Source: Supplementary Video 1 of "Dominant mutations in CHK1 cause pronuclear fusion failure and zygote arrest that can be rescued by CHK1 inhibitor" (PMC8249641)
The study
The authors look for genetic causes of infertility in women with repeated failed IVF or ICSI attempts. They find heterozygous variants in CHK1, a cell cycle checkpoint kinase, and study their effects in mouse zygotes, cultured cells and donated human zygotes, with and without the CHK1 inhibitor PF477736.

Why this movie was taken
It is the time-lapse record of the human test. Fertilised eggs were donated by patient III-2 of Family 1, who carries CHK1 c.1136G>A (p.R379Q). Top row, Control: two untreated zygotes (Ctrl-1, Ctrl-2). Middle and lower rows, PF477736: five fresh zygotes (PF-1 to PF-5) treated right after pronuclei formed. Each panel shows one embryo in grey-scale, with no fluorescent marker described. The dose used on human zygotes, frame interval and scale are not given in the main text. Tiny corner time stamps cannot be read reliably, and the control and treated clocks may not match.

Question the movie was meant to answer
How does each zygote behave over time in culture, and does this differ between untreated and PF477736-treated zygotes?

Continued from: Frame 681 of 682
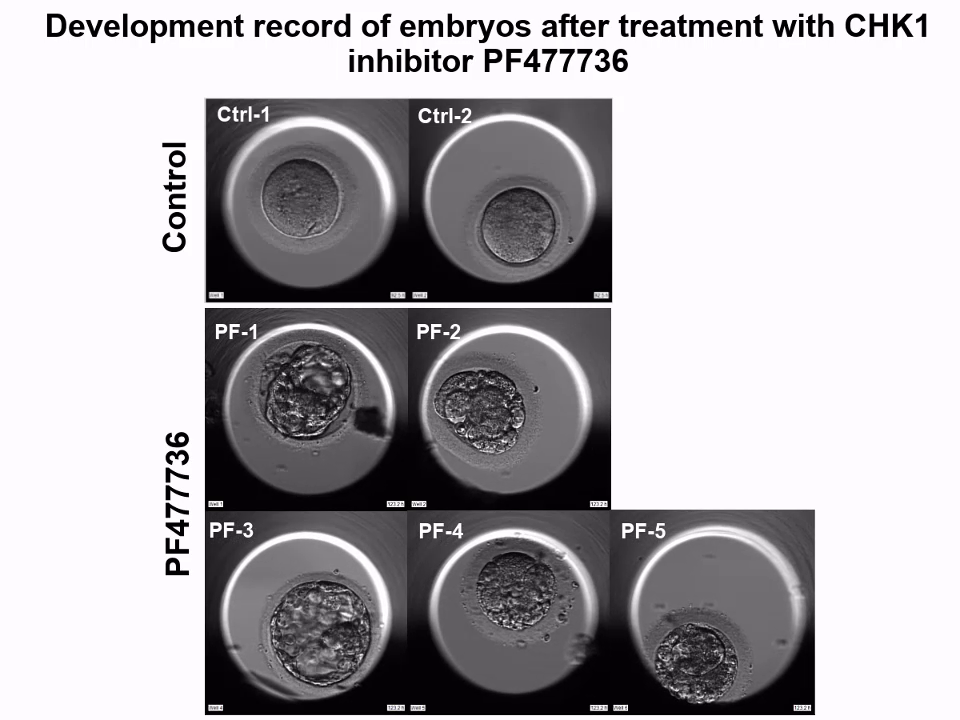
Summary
After fertilisation, CDK1–cyclin B dissolves the pronuclear envelopes and starts the first mitosis; CHK1 restrains it through CDC25. In other work p.R379Q opened CHK1's self-inhibited shape [PMC11549291], so in these eggs overactive CHK1 probably holds the brake on. Ctrl-1 and Ctrl-2 stayed single cells from 22.2 to about 92.5 h, with pronucleus-like detail that lost its outline from about 40 h.

All five PF477736-treated zygotes left this state by about 29 h. Pronuclei vanished in PF-3 (18 h), PF-5 (19–20 h), PF-1 (20 h) and PF-4 (by 23.8 h). PF-3 was two-celled at 20.7 h and PF-1 at 22.7 h, whereas PF-5, PF-4 and PF-2 blebbed and partitioned irregularly. PF-3 cleaved again at 31–32, 48–49 and from about 69 h; PF-1 at 34–37, 55–57.5 and probably 80–84 h. They compacted from about 77 h (PF-3) and 84 h (PF-1), though PF-1 partly loosened. PF-3 had a cavity by about 101 h and PF-1 by 109–110 h, fully expanded by 121.0 h. Their collapse, probably after handling, appeared at 121.7 h, and both were refilling by 123.2 h. PF-2, PF-4 and PF-5 formed no clear blastocyst.

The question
The movie answers it partly. The difference in behaviour is clear: neither untreated zygote cleaved, while all treated zygotes became active and PF-1 and PF-3 reached blastocyst. Frame 121 shows two-celled PF-1 and PF-3 beside undivided controls, frame 291 multicellular embryos beside the same single cells, and frames 613–681 blastocysts. The timing also places the block: treated pronuclei fade (frames 53–87) about 2.5 to 4 h before cleavage or blebbing, while control pronuclei persist.

This supports excess CHK1 activity as a reversible block before pronuclear breakdown. However, two controls and five treated zygotes are few, the clocks start 12.6 h apart, and stopped controls add nothing after 92.5 h. Kinase activity, spindles and chromosomes are not measured, and off-target inhibition remains possible. CDC25 need not be the only route: mutant CHK1 also over-activates MICAL3, which dismantles F-actin needed for pronuclear breakdown [PMC11549291]. Rescue was incomplete, and healthy embryos were not demonstrated here.

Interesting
First-division quality tracked outcome. The two zygotes that split cleanly became blastocysts; the three that blebbed or fragmented did not (frames 69–121). Yet PF-1 blebbed strongly at its second division and recovered (frames 151–165), so blebbing alone is not fatal. Premature mitosis with damaged DNA could explain the failures: in mouse zygotes carrying another overactive CHK1 variant, a higher inhibitor dose released the block but raised DNA damage, and a lower dose did not [PMC8783945]. A possible third pronucleus in PF-5 is another explanation. With five embryos the cause is uncertain; dose tests, live chromosome and spindle imaging and γH2AX staining could separate drug effects from egg quality.

PF-5 repeatedly formed large fluid spaces from about 95 h, as early as PF-3 cavitated, and PF-4 opened a small one near 116–121 h, despite disordered partitions (frames 517–669). Fluid transport may follow a developmental timer that does not require normal cleavage; degenerative vacuoles are equally plausible. My confidence is low. Nuclear, membrane and junction staining, plus ouabain to block Na⁺/K⁺-ATPase, would test it.

PF-1 and PF-3 re-expanded within about 1.5 h of collapse (frames 673–681). This shows working trophectoderm with fair confidence, but says nothing about ploidy or the inner cell mass. A later paper reports a stem cell line from an inhibitor-treated blastocyst of a patient [PMC11549291], so competence is plausible. Lineage staining (CDX2, NANOG), chromosome sequencing and comparison with non-carrier blastocysts collapsed the same way would test it.

